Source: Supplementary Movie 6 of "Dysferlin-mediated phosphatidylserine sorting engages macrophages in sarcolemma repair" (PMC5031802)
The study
The authors use a laser to make small lesions in the sarcolemma (plasma membrane) of single muscle fibres in living, anaesthetised zebrafish embryos, 3 to 5 days old, and film fluorescent sensors for proteins and lipids to learn how the membrane is repaired.

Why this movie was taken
It tests whether the lipid phosphatidylserine (PS) can be reached from outside an injured fibre. Other myofibers, outside the field of view, express and secrete the PS-binding sensor secA5-YFP (annexin V-YFP, yellow). The fibre that is injured does not make the sensor, so any sensor that binds to it comes from the extracellular space. Grey is bright field. There is a single panel; the arrow marks the site of membrane damage. The sarcolemma was damaged with a two-photon laser at 860 nm and imaged by confocal microscopy at room temperature. The printed clock runs from 0 to 282 s over 48 frames, about 6 s apart if evenly spaced. Scale bar 4 µm.

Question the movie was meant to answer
Does a PS sensor supplied only from outside the cell bind to a wounded myofiber, and if so, where and when?

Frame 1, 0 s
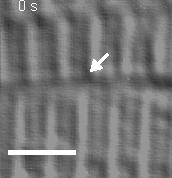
Two skeletal muscle fibres lie side by side, each packed with myofibrils whose sarcomeres repeat about every 1.8 µm, judged against the scale bar. The striations are out of register across the dark seam between them, as expected for separate cells, so the seam should contain the two sarcolemmas and a thin extracellular cleft. The arrow marks the damage site at this border, apparently on the edge of the upper fibre.

In resting cells, flippases keep PS almost entirely on the cytosolic leaflet, where an extracellular protein cannot reach it. Annexin V binds PS only with calcium, which is plentiful outside the cell. Distant fibres secrete the sensor and this fibre does not make it, so binding here would mean that PS has become accessible from the extracellular space, either on the outer leaflet or through an open lesion.

At the start of the clock, the fibre shows no detectable secA5-YFP along the border or at the arrow, and its sarcomeres are orderly with no obvious local contraction or gap. Accessible PS is therefore below detection. Free sensor is probably present in the cleft but too dilute to see, though this frame cannot prove that. Nor can it show whether the laser has already fired.

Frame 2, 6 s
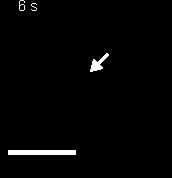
The fibre's response cannot be read for this moment: the bright-field image drops out completely, so the loss of striations and border is an imaging change and does not mean the sarcomeres have dissolved. The laser is very probably making the wound now. Companion movies from the study go dark at this same clock time, and one shows faint fluorescence confined to a small block at the wound site, as expected while only that spot is being irradiated. No secA5-YFP is visible at the arrow here, but with imaging interrupted that absence says nothing about whether PS is accessible.

If the tear is opening, calcium is probably already entering through it. The sensor, though, would have to reach the site from the extracellular space and accumulate there before we could see it, so a dark field this early would not rule out PS exposure.

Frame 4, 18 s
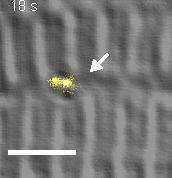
The wounded fibre now has a dense patch of signal at its border, consistent with extracellular secA5-YFP binding PS that the lesion has made accessible. The two-lobed patch is about 1.7 µm long, roughly one sarcomere, lies along the border about 1 µm from the arrow tip, and has a fainter fringe toward the neighbouring fibre. The rest of the border shows no detectable sensor, so PS exposure looks local. The cleft probably supplies sensor quickly, and calcium-dependent binding would concentrate it.

Onset can only be placed between 0 and 18 s, because the field was still dark at 12 s, probably while the laser was firing.

The tissue around the patch has changed too: the nearest striation of the upper fibre ends about 0.6 µm shorter than at 0 s, and a dark structure with a curved rim bulges toward the neighbour. This damage straddles the border, so bright field alone cannot say which fibre was torn; I follow the arrow in assigning it to the upper one. Striations on either side keep their roughly 1.8 µm spacing, so there is no lasting contraction. Laser-made autofluorescent debris could add to this first signal; continued growth would favour sensor binding. Outer-leaflet PS and inner-leaflet PS reached through the tear cannot yet be told apart.

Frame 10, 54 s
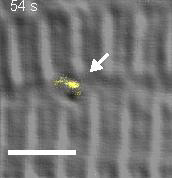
The wounded fibre keeps its PS signal confined to the lesion but loses part of it. The secA5-YFP patch drops by about a quarter within the first 6 s, as one of its two bright lobes fades to a weak, fluctuating tail. It then holds fairly level, with the lobe nearer the arrow persisting as a compact core, and is dimmer again at 54 s, when the fringe toward the neighbouring fibre thins and exposes dark material that probably marks damage. One dim frame does not establish a further decline.

The growth that would have favoured sensor binding over laser-made autofluorescence has not appeared. Some of the first signal may have been debris that bleached or dispersed; alternatively, PS-bearing membrane may be rearranging, losing sensor or leaving the focal plane.

The core stays fixed relative to the sarcomeres, both drifting together by about 0.3 µm, so the label is probably anchored to membrane or debris there rather than diffusing in the cleft. The adjacent sarcolemma remains unlabelled, and the sarcomeres keep their spacing, so neither PS exposure nor contraction is visibly spreading.

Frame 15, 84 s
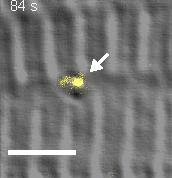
The wounded fibre recovers its PS signal at the lesion after the dim moment at 54 s, with only a slight net gain so far. The secA5-YFP signal rebounds within 6 s, and the core regains by 66 to 72 s the strength it had at 30 to 42 s. By 84 s it is a rounder spot about 0.6 to 0.7 µm across, and the brightly labelled area is the largest since 18 s, though total signal is only about a sixth above the earlier plateau. So fast a rebound suggests that the 54 s dip was partly a focus change or fluctuation, and the regrowth is weak evidence for new sensor capture.

If the slight gain is real, more sensor may be arriving from the cleft and filling existing PS sites, or PS-rich membrane may be gathering at the lesion; the sensor alone cannot separate these. The tail along the border keeps changing shape, forming an arch and then a separate lobe before rejoining the core, so its membrane is probably less settled or near the detection limit.

Core and sarcomeres drift together by another 0.3 µm, so the label remains anchored. The dark damaged material toward the neighbouring fibre stays mostly unlabelled, as does the sarcolemma beyond the lesion.

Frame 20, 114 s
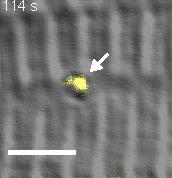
The wounded fibre now clearly gathers PS signal at the lesion, and the secA5-YFP core forms a fuller cap about 0.9 µm across. The brightly labelled area is about 40% larger than at 84 s, and the total is back to about its 18 s level. Bleaching debris should only fade, so a rise held over several frames favours continuing capture of extracellular sensor, although focus could contribute. Most of the gain in area is in place by about 102 s, with only modest change since, so capture may be slowing, though display saturation could hide further binding. The tail along the border becomes shorter and joins the core more closely. PS-bearing membrane may be compacting into one mass, or sensor may be filling sites between the two.

The core also extends toward the neighbouring fibre, over part of the dark material that was mostly unlabelled at 84 s. Some of that material may therefore be PS-bearing membrane, unless the label simply overlaps it in projection.

The adjacent sarcolemma stays dark and sarcomere spacing is unchanged, as fibre and label drift together by roughly another 0.2 to 0.3 µm. A faint, flickering signal inside or across the neighbouring fibre, several micrometres away, probably reflects background sensor or debris; its origin is unclear.

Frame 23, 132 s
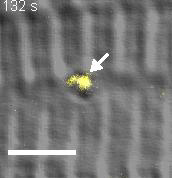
The wounded fibre is holding its PS signal at the lesion, with little net gain, while the labelled membrane is redistributed. The secA5-YFP core stays about as bright. The tail along the border fills in, first as an arch at about 126 s and then as a thicker lobe joined to the core, so the patch now spans about 1.5 µm. More sensor may be binding PS in the tail, or PS-bearing membrane may be shifting within the patch or into focus; its fluctuating shape leaves these open.

The label that reached over the dark material at 114 s has drawn back and exposed it again. That weakens my suggestion that this material carries PS, and the tail's recovery argues against lasting compaction into one mass.

Patch and sarcomeres drift together by another 0.2 µm or so, so the label remains anchored. The adjacent sarcolemma shows no sustained sensor binding, and sarcomere spacing is unchanged: accessible PS is still a local feature of the wound.

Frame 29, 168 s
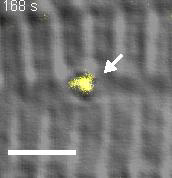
The wounded fibre adds more PS signal at the lesion without letting it spread. The secA5-YFP total rises by about a fifth between 132 and 168 s, most of it in a step between 156 and 162 s rather than as steady growth. The centre of the core hardly brightens; the gain lies around it, where label extends slightly toward the fibre interior and the tail refills. Capture of extracellular sensor at newly exposed or newly gathered PS sites would explain this, but a small focus change could produce such a step, and saturation could hide gain in the core.

The tail thins to a small speck by 150 s, then refills and merges with the core into a wedge about 1.6 to 1.7 µm long. Because it has faded and recovered before, part of the gain probably reflects mobile or out-of-focus membrane returning to view.

The label still sits at the same place relative to the sarcomeres; only the drawn arrow has moved. The sarcolemma beyond remains unlabelled about 150 s after the first signal, so any lateral escape of exposed PS is below detection, perhaps because it is held in the wound membrane.

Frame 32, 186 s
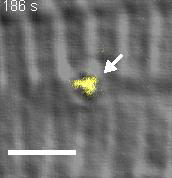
The wounded fibre is holding its accessible PS steady at the lesion, and the slow gain seen up to 168 s has levelled off. The secA5-YFP patch still spans about 1.5 µm along the border and 1.2 µm across it. The core looks slightly less uniformly dense than at 168 s, but that is within earlier fluctuations. The tail narrows at about 174 s, then fills in again as a short arm joined to the core, another reversible change that need not mean new PS exposure.

A plateau would fit sensor having occupied most reachable PS sites, or binding balanced by loss; display saturation could still hide slow capture.

Patch and sarcomeres drift together by roughly 0.2 µm, so the label remains anchored. The neighbouring fibre's striations blur, probably from a focus shift rather than sarcomere damage. Faint signal inside the injured fibre at 186 s appears only once, so it is not evidence of sensor entry or spreading PS.

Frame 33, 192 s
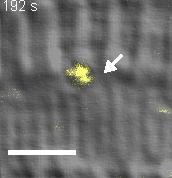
The wounded fibre keeps its accessible PS at the lesion through an abrupt tissue shift. In 6 s, sarcomeres and secA5-YFP patch move together by roughly 0.7 to 0.9 µm, several times the drift between recent notes. The patch keeps its place on the border, which strengthens the case that the sensor is bound to wound membrane or attached debris.

The tissue also changes depth. The neighbouring fibre's single striations become double, with an extra band midway in each 1.8 µm repeat; the repeat itself is unchanged, so this fits a new optical section through the same sarcomeres and not contraction. A whole-sample movement is the likeliest cause, perhaps a twitch elsewhere in the fish.

The patch looks looser, with a dense core, a dimmer tail and a lobe toward the neighbouring fibre, but its total signal and span are similar. The new section through the same PS-bearing membrane explains this better than new exposure within 6 s.

Faint, scattered signals appear across the neighbouring fibre, away from the lesion. They could be sensor on membranes brought into focus, debris or background; they do not form a continuous spread from the wound, and one frame cannot establish new PS exposure.

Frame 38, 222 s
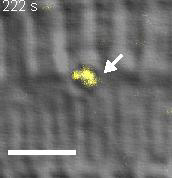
The wounded fibre holds its accessible PS at the lesion, with no clear net gain, and the labelled membrane has settled into a bent shape. The secA5-YFP lobe toward the neighbouring fibre, seen at 192 s, persists in every frame since, so it is more than flicker. It joins the core in an arch by about 204 s, while the tail along the border condenses into a compact knob by 222 s. PS-bearing membrane may have folded or shifted within the wound, or the tissue shift may have left a different section of the same mass in view. The dark material beneath the arch stays mostly unlabelled.

Patch and sarcomeres drift together by roughly 0.3 to 0.4 µm, so the label remains anchored, and the sarcolemma on either side stays unlabelled. The faint signals across the neighbouring fibre largely fade by 210 s, while another appears deep in the injured fibre, far from the wound. With no connection to the lesion, these look like background sensor or debris rather than spreading PS.

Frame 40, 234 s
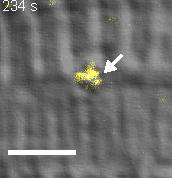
The wounded fibre still confines accessible PS to the lesion, but label there is increasing again. At 228 s the secA5-YFP total jumps by about a fifth and at 234 s stays more than a tenth above its 222 s level. The core itself brightens little; most of the gain is new area. A short spur reaches toward the fibre interior, and dim label covers some of the dark material on the neighbour's side. Both persist at 234 s, when the patch spans about 1.6 to 1.7 µm across the border, against about 1.4 µm at 222 s. Its length along the border hardly changes.

Sensor may be reaching new PS sites, or PS-bearing membrane may be gathering or rearranging. The step coincides with a tissue slide of about 0.25 µm in the same 6 s, so a different section of the mass may also be in view. The label over the dark material partly revives the idea that it carries PS, though overlap in projection remains possible. The tail has loosened from a knob into a broader arm, so its compact shape was not a settled state.

Patch and sarcomeres shift together by about 0.35 µm over the interval, so the label remains anchored. The adjacent sarcolemma is unlabelled, and the scattered faint spots in both fibres do not connect to the wound.

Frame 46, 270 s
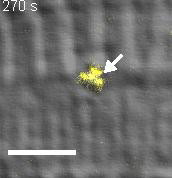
The wounded fibre gathers still more PS signal at the lesion without letting it spread, while the labelled material reorganises into three arms. The secA5-YFP total rises by nearly a fifth over this interval and is about a third above its 222 s level, and the brightly labelled area grows to about 1 µm². The clearest change is on the side of the neighbouring fibre: the small knob seen at 234 s fills in and joins the core by 240 s, then remains a strong arm. The once-rounded core becomes indented between the arms by about 258 s. The patch still measures only about 1.8 µm both along and across the border.

A gain held from 240 to 270 s fits renewed sensor capture, or PS-bearing membrane gathering and folding at the wound; a slow focus change could also contribute. It means that the earlier plateau was not a final limit on accessible PS.

Dim label persists over part of the dark material, modestly supporting PS-bearing membrane there. The spur toward the fibre interior, however, fades and returns, so I gave it too much weight at 234 s.

Patch and sarcomeres drift together by roughly 0.2 µm. The adjacent sarcolemma stays unlabelled, and distant faint spots change place between frames, as expected for background or mobile sensor.

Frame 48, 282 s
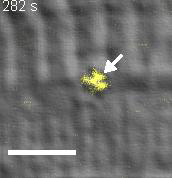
The wounded fibre ends the movie with PS still accessible at the lesion, neither spreading nor cleared. The three-armed secA5-YFP patch persists, slightly dimmer than at 270 s. The tail arm almost separates from the core at 276 s and is rejoined by 282 s, another reversible change, probably from membrane shifting within the wound or through focus. Dim label over the dark material persists in part but is patchier, so whether that material carries PS remains unsettled. Patch and sarcomeres drift together by about 0.3 µm.

Over the whole movie, extracellular sensor marks the lesion from 18 s, loses about a quarter of its signal by 24 s, and then builds up in stages: from about 90 s to 168 s, and again after 222 s, to roughly twice the 24 to 54 s level. It stays within about 2 µm throughout, while the sarcolemma alongside remains unlabelled. PS-rich membrane probably accumulates there and is held in place, though part of the later rise followed tissue shifts. The sensor cannot tell outer-leaflet PS from inner-leaflet PS reached through the tear, nor show whether the membrane has resealed. Bound annexin V could itself slow PS removal.

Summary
A resting muscle fibre keeps PS on the cytosolic leaflet, out of reach of extracellular annexin V. A tear can expose that PS or move it outward, while calcium and sensor in the cleft allow binding. At 0 s the fibre's border shows no detectable secA5-YFP, and nothing can be read at 6–12 s, probably while the laser fires. By 18 s signal marks the lesion. About a quarter is lost by 24 s, and the rest holds roughly level, with a brief dip at 54 s. Label then builds in stages, from about 90 to 168 s and again after 222 s, to roughly twice the 24–54 s level, as expected for continuing sensor capture; display saturation could hide more, and focus changes contribute to some steps. From 192 s, after a tissue shift that also changes the optical section, the patch looks bent, and it ends three-armed. It moves with the sarcomeres, stays within about 2 µm and persists to 282 s, while the adjacent sarcolemma remains unlabelled. PS-rich membrane is probably gathered and held at the wound. Whether it forms a seal, or is later removed, is not shown.

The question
Yes: externally supplied sensor appears to bind the wounded fibre, at the lesion on its border. The movie answers where clearly and when partly. The site is unlabelled at 0 s and labelled at 18 s, but the unreadable frames hide the exact onset. The first signal could include autofluorescent debris; staged growth from about 90 s onward and persistence to 282 s make binding the better reading. That the sensor came from outside rests on the experimental design, and that the upper fibre was the one torn rests on the arrow, since the visible damage straddles the border. The movie cannot separate outer-leaflet PS from inner-leaflet PS reached through the tear or on debris, and it includes no control with a sensor that cannot bind PS.

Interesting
1. The label stays within about 2 µm for over four minutes, whereas freely diffusing lipid should spread many micrometres. PS may be trapped by a barrier or by bound proteins, or annexin V itself may immobilise it. On artificial bilayers an annexin V lattice slows lipid diffusion to about 15% (PMC6957514), which alone would still allow micrometres of spread, so something else probably helps. Confinement: fairly sure; cause: unsure. Test: photobleach part of the patch, and repeat with a different PS sensor, such as a lactadherin C2 domain.

2. The signal falls by about a quarter between 18 and 24 s, then builds from about 90 s. Early debris or transient exposure may precede delivery of PS-rich membrane. In the study's LactC2/AnxA2a movie, the AnxA2a channel also shows a weak spot at 18 s, well before its main rise after about 60 s, so an early laser-made component is plausible. Moderately sure of the sequence, since focus could contribute. Test: injure fibres without sensor, or with a non-binding mutant, and image z-stacks alongside a membrane marker.

3. The sarcomeres beside the lesion keep roughly their original spacing, although calcium probably entered; in the study's calcium movie of a small lesion, the signal rises near the wound and not farther along the fibre. Rapid sealing, calcium buffering or mechanical restraint could prevent local contracture. Fairly sure of the spacing, unsure why. Test: image a calcium indicator and a Z-disc marker during injury while varying external calcium and lesion size.

